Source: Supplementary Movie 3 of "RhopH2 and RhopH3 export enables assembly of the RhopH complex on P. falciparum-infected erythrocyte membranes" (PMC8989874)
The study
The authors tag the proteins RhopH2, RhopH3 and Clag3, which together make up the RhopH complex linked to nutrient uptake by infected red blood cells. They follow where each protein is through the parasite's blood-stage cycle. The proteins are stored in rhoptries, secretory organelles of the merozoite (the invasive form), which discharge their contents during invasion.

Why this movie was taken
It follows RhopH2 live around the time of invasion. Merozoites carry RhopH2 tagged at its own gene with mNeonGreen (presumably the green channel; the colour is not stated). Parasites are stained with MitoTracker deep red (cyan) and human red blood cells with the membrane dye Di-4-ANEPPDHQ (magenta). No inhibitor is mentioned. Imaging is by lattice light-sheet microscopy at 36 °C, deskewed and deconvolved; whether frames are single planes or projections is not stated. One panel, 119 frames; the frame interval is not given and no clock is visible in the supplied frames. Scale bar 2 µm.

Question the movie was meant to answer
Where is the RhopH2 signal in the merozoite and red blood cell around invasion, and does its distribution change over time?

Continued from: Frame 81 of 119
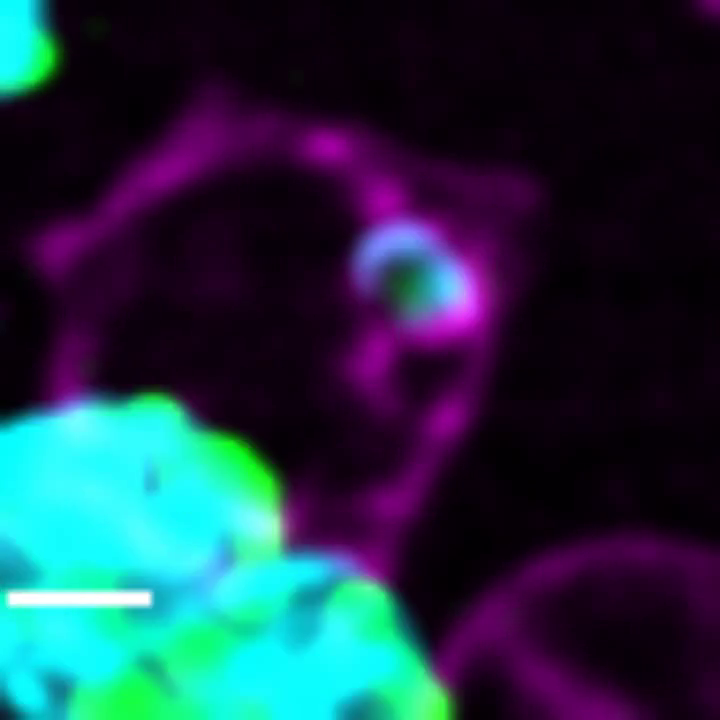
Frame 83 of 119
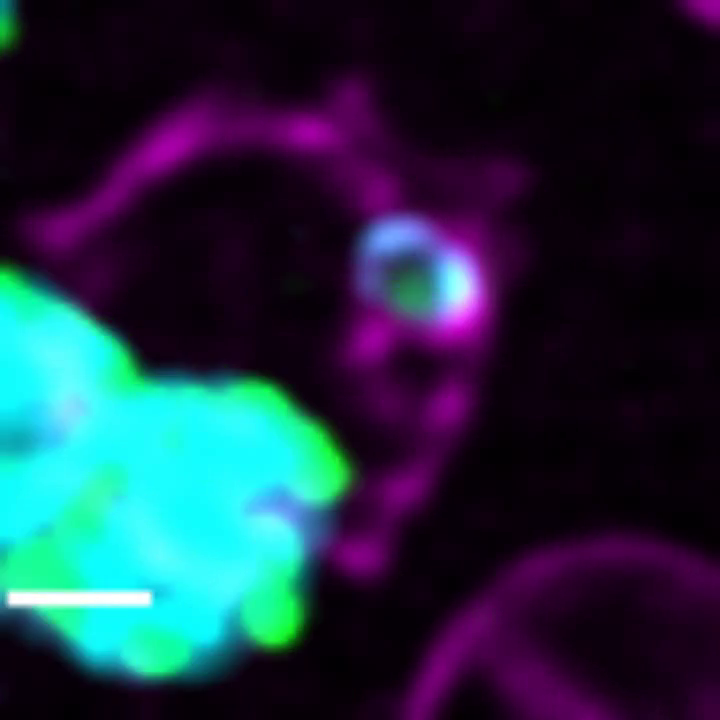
The invaded parasite stays anchored beneath the crenated surface, and its MitoTracker resolves into an intense spot on the surface-facing side plus a weaker, nearly complete rim. Spot and rim coexist at frames 82–83. The spot is probably the mitochondrion, and the rim dye at the parasite's periphery. RhopH2 leaves the centre at frame 82, lying as a faint patch toward the rim opposite the spot, and is central again at frame 83. It is therefore moving within the vacuole ring, as a turning parasite would show, rather than being released, and the host membrane still lacks clear RhopH2. Di-4-ANEPPDHQ still encircles the parasite.

The two merozoite masses advance over the host together while turning, so they are probably stuck to each other. Their outward tips keep RhopH2 caps. The host membrane can be traced beneath them without a dent, so no entry is under way. Crenation is still active: one spicule flattens while another rises nearby by frame 83, although a turning cell could look similar. Where the masses withdraw, the uncovered edge ends in a membrane-dense knob without visible RhopH2.

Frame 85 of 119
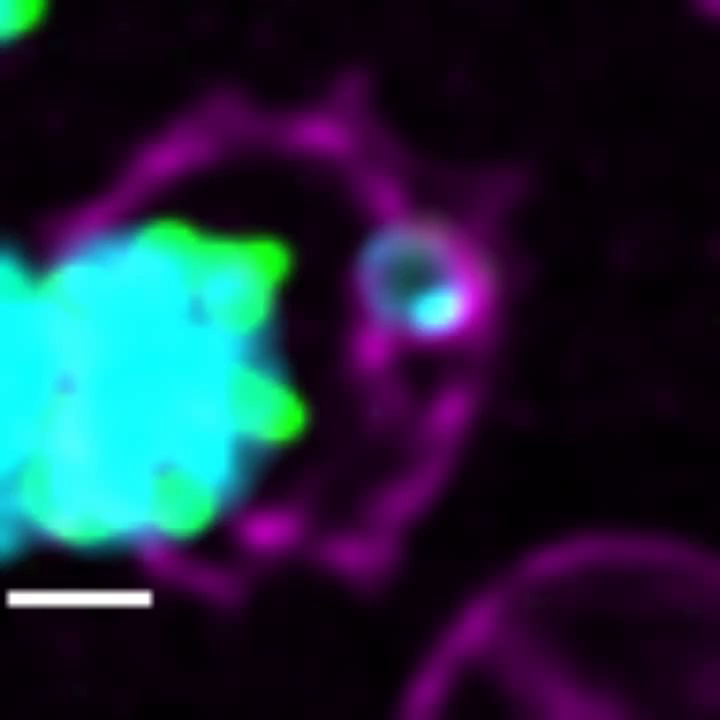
The invaded parasite, still anchored beneath the crenated surface, is probably turning. Its intense MitoTracker spot moves about 0.4 µm along the body's edge, away from the surface-facing side, while the weaker rim persists, which supports reading the spot as the mitochondrion and the rim as separate dye. RhopH2, central at frame 83, lies at frames 84–85 as a faint patch toward the rim opposite the spot, overlapping the inner edge of the Di-4-ANEPPDHQ ring. RhopH2 at the parasite's edge or vacuole membrane would look like this, but so would a small internal pool swung round by rotation, and the signal is weak.

The merozoite mass turns over the host, mostly by frame 84. Its RhopH2-capped tips now project across the cell without membrane wrapping around them, and the host outline stays continuous beneath, so they lie above or below it rather than entering. The host edge shows spicules, a concave stretch and a membrane-dense patch, again without clear RhopH2. One shoulder elsewhere sharpens, so crenation is still changing.

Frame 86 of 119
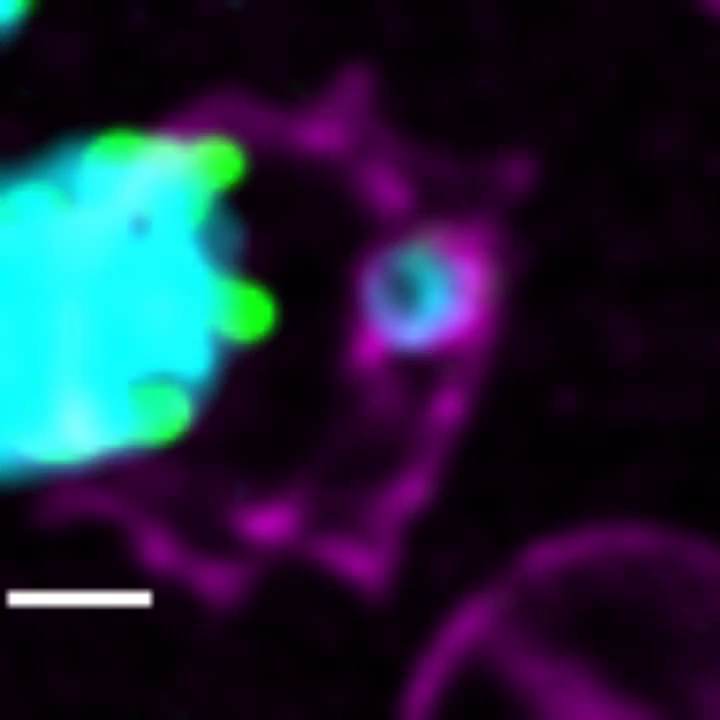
The invaded parasite stays anchored beneath the crenated surface, but its intense MitoTracker spot gives way within one frame to a thick, uneven ring around a dark centre. A small mitochondrion that turned or moved in depth could do this, so the division into a mitochondrial spot and a separate dye rim is plausible rather than secure. RhopH2 is fainter than in frame 85 but lies in about the same place, toward the rim facing the nearby spicule. It is near the limit of detection, so it cannot decide between the parasite's interior, its edge and the vacuole. The Di-4-ANEPPDHQ ring is unchanged around it, thickest at the host surface, so the parasite turns inside a vacuole that itself stays put.

The merozoite mass turns and partly withdraws, its RhopH2-capped tips moving with it and still compact, so there is no sign of discharge or entry. The host edge it uncovers is crenated but carries no clear RhopH2, again arguing against transfer by contact.

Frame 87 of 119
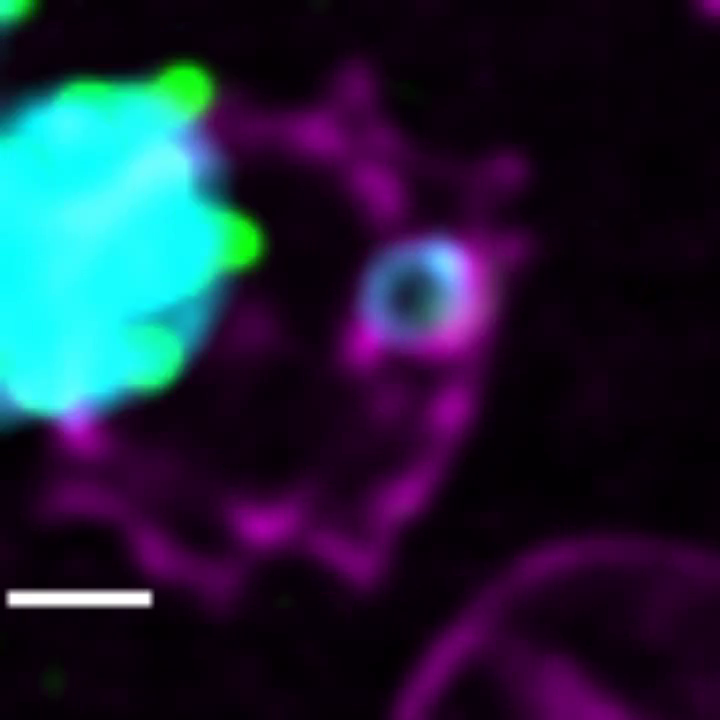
The invaded parasite is still turning or flexing in place. Its MitoTracker pattern becomes a thinner, nearly complete ring, strongest on the side facing the nearby spicule. That is where faint RhopH2 lay in the previous frame. RhopH2 has now moved to the opposite half, as a dim patch at the lower, surface-facing side of the ring, partly mixed with membrane label. A pool that changes sides so fast is more likely carried by a rotating parasite than fixed in the vacuole membrane, although movement through the imaged depth could look the same. Di-4-ANEPPDHQ still encloses the parasite and stays thick toward the host surface, and a small new membrane bump appears beside it, consistent with continuing crenation.

The merozoite mass slides about a micrometre along the host with slight rotation. Its RhopH2 caps keep their spacing and stay compact, as expected of a cohesive group with undischarged rhoptries. It uncovers a membrane-dense patch without clear RhopH2, and no entry is visible.

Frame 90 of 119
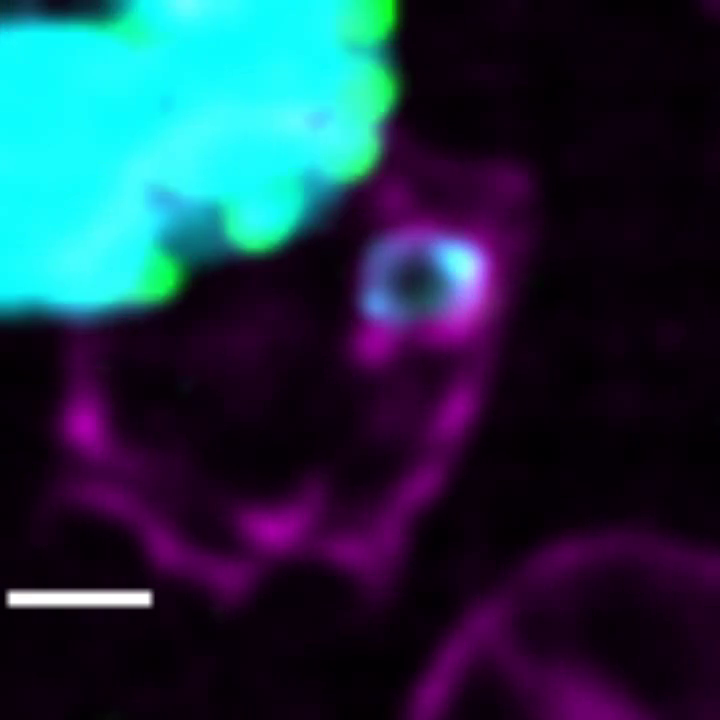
The invaded parasite stays anchored beneath the crenated surface and still holds some RhopH2. A patch inside the vacuole ring is distinct at frame 88, about where it lay at 87, weaker at 89 and barely detectable at 90. A signal that swings this much between neighbouring frames probably turns or moves through the imaged depth, and a fall over two frames is not loss. It still cannot be assigned to parasite or vacuole. MitoTracker regains an intense spot near the spicule while the rim persists, on the side away from the RhopH2 patch, so a small mitochondrion plus weaker peripheral dye is plausible. Di-4-ANEPPDHQ encircles the parasite, thickest on the surface-facing side.

Next to the parasite, two spicule tips blend into one broad corner, while the host's far edge is nearly unchanged, so reshaping is now mostly local. The merozoite mass rolls steadily across the host, its RhopH2 caps riding on the lobes. The membrane under it stays continuous, with no visible entry, and the edge it uncovers lacks clear RhopH2.

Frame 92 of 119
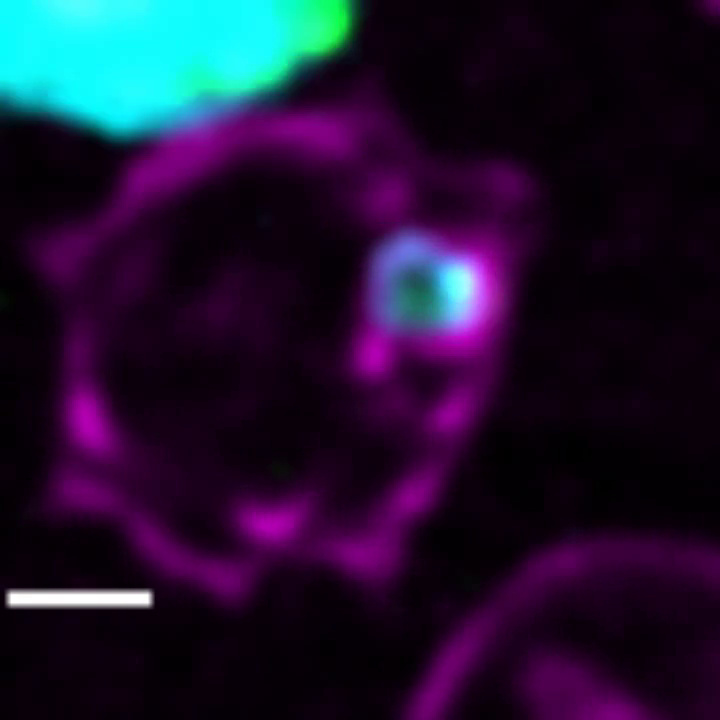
The invaded parasite still holds RhopH2. Its signal, barely detectable at frame 90, returns faintly at 91 and is clearer at 92, filling the centre and inward-lower part of the MitoTracker ring. This recovery supports retention with turning or depth change over progressive loss, though label above or below the parasite, including in the vacuole, would also look central. The intense MitoTracker spot persists on the surface-facing side while the rest of the rim weakens, again fitting a small mitochondrion plus dye elsewhere in the parasite. Di-4-ANEPPDHQ surrounds both labels as a closed ring, much thicker where it abuts the host surface, so the parasite is enclosed but the link to the surface is unresolved.

The merozoite mass withdraws across the host over both frames, its remaining RhopH2 caps moving with it, without visible entry. The membrane it uncovers is a continuous, thick arc ending in a spicule, without clear RhopH2 or MitoTracker left behind, further evidence against transfer by contact. Crenation persists, with the far-edge spicules nearly unchanged.

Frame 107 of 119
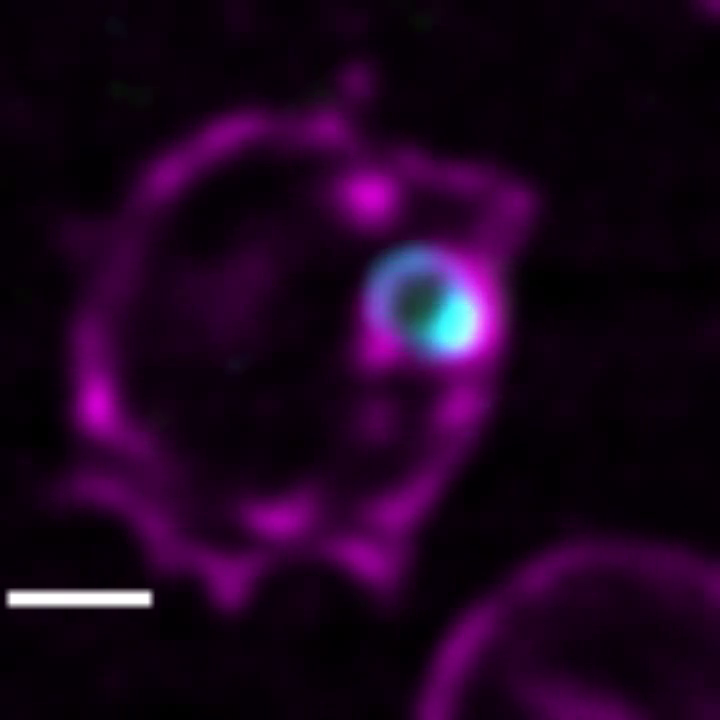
The invaded parasite becomes steadier beneath the crenated surface. After shifting a little along the surface-facing side by about frame 97, its intense MitoTracker spot barely moves through frame 107 while the weaker rim persists, strengthening the case for a small mitochondrion plus dye elsewhere in the parasite. RhopH2 is central and fairly distinct through about frame 101, then declines by roughly a third to a half by 105–107. With the mitochondrial spot so steady, turning explains this dimming less well than earlier flickers. Slow spread, bleaching or a depth change remain possible, and no RhopH2 appears on the host membrane. The Di-4-ANEPPDHQ ring around the parasite is closed and steady, about 1.5 µm across, thick only where it abuts the host surface.

The merozoite clump has withdrawn almost completely by frame 93 without visible entry, leaving continuous host membrane free of clear RhopH2. Crenation continues: one spicule near the parasite lengthens by frames 99–105, and at 107 its tip looks like a separate knob, probably joined by a thin or out-of-plane neck, though vesicle shedding is possible. Another spicule, on the far edge, sharpens.

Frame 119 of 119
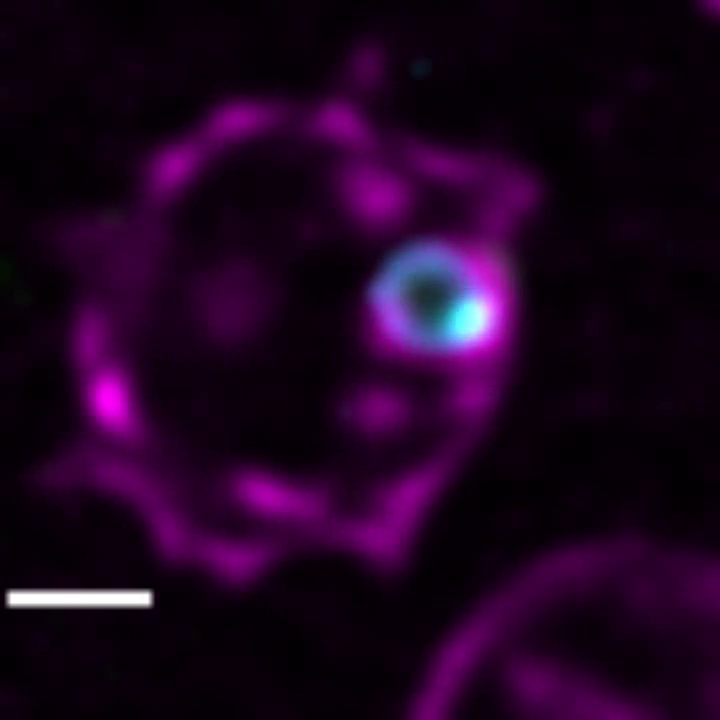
The infected red cell ends the movie still crenated, with its parasite enclosed beneath the surface and little RhopH2 visible. The MitoTracker spot stays nearly fixed and the rim persists. Central RhopH2 continues a slow, uneven decline, to about half its frame 93–101 level, with brief upturns such as frames 109 and 112. The surface-facing membrane label does not fade alongside it, so the whole picture is not simply dimming, but bleaching of the mNeonGreen, spread or a depth change could each contribute. A faint RhopH2-like tint edges the outer part of the Di-4-ANEPPDHQ ring at 117–119, too weak to show transfer to vacuole or host membrane. That ring stays closed around the parasite and thick at the surface, so enclosure is clear but pinching off is never demonstrated.

Crenation now changes slowly: one far-edge spicule blunts from about frame 113, while the neighbouring red cell stays smooth. The knob near the parasite keeps its place, favouring a tethered spicule tip over a shed vesicle. A small membrane spot inside the host gradually becomes distinct, perhaps a spicule or fold seen end-on.

Overall, RhopH2 goes from a concentrated pole before entry to a dim, diffuse signal inside the vacuole, consistent with discharge but not proof of it.

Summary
A *P. falciparum* merozoite enters a red cell by turning its apical end to the membrane, discharging its rhoptries and infolding host membrane around itself as a vacuole. No frame interval is given, so times are frames. The host appears uninvaded at frame 1. The merozoite tumbles against it at frames 6–8, its RhopH2-rich pole facing away, toward and away again, and by frames 9–10 that pole faces the host. Di-4-ANEPPDHQ then forms a spot (10–11), an inward spike (12), a horseshoe (14–16) and, from frame 18, a ring around the parasite. RhopH2 falls sharply between about frames 12 and 18. The host rounds up by frame 36, then crenates from frame 58, losing about a fifth of its cross-section, and stays crenated to frame 119 while its neighbour remains smooth, suggesting a local cause. The parasite stays beneath the surface inside a membrane ring about 1.5 µm across, thickest where it abuts the surface, so it is enclosed, but pinching off is never demonstrated. Merozoite clumps with intense RhopH2 caps pass over the host around frames 67–74 and 78–92. The host membrane stays continuous and undented beneath them, so none enters. RhopH2 in the invaded parasite stays dim, flickers, and declines slowly after about frame 101.

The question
The movie answers this largely. Before entry, RhopH2 lies at one pole of the merozoite, which faces the host by frames 9–10, consistent with rhoptries. Between frames 12 and 18 its in-section signal drops about fivefold and becomes diffuse. Parasites outside stay intensely labelled (frames 20–29, 66, 86), so bleaching alone is a poor explanation and discharge fits best, as does the authors' own caption that the signal becomes diffuse as the vacuole forms. Afterwards RhopH2 is a weak patch inside the vacuole ring, almost undetectable at frames 53–63 and clearer at 77–78, 88 and 93–101. It shifts from side to side, probably because the parasite turns. No lasting peripheral RhopH2 rim is seen. Parasite, vacuole space and vacuole membrane cannot be separated. Where membrane and MitoTracker saturate, mainly at the surface-facing side, RhopH2 cannot be read. None appears on the host membrane, though the background is black, so a weak pool could lie below the display floor.

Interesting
The vacuole ring keeps a thick side against the host surface to frame 119. It could be an unsealed neck, folded host membrane or simple apposition of two membranes. Its persistence is fairly certain, its meaning is not. A membrane-impermeant extracellular dye, or correlative electron microscopy, would test continuity.

The parasite appears to keep turning inside a vacuole that stays put: MitoTracker and the RhopH2 patch change sides between neighbouring frames (82–88) while the membrane ring hardly moves. Twisting in the new vacuole is described in other work (PMC8206130). From about frame 97 the MitoTracker spot is nearly fixed, as if this motion had slowed. I am moderately confident, because depth changes could mimic rotation. Full volumes with matrix-targeted mitochondrial and nuclear markers would test it.

Undispersed merozoites with apical caps near the host did not invade. Poor dispersal, lost viability, separation in depth or the crenated state of the host could explain this; confidence is low. Compare dispersed and clumped merozoites in volumes, using calcium and rhoptry-secretion reporters.

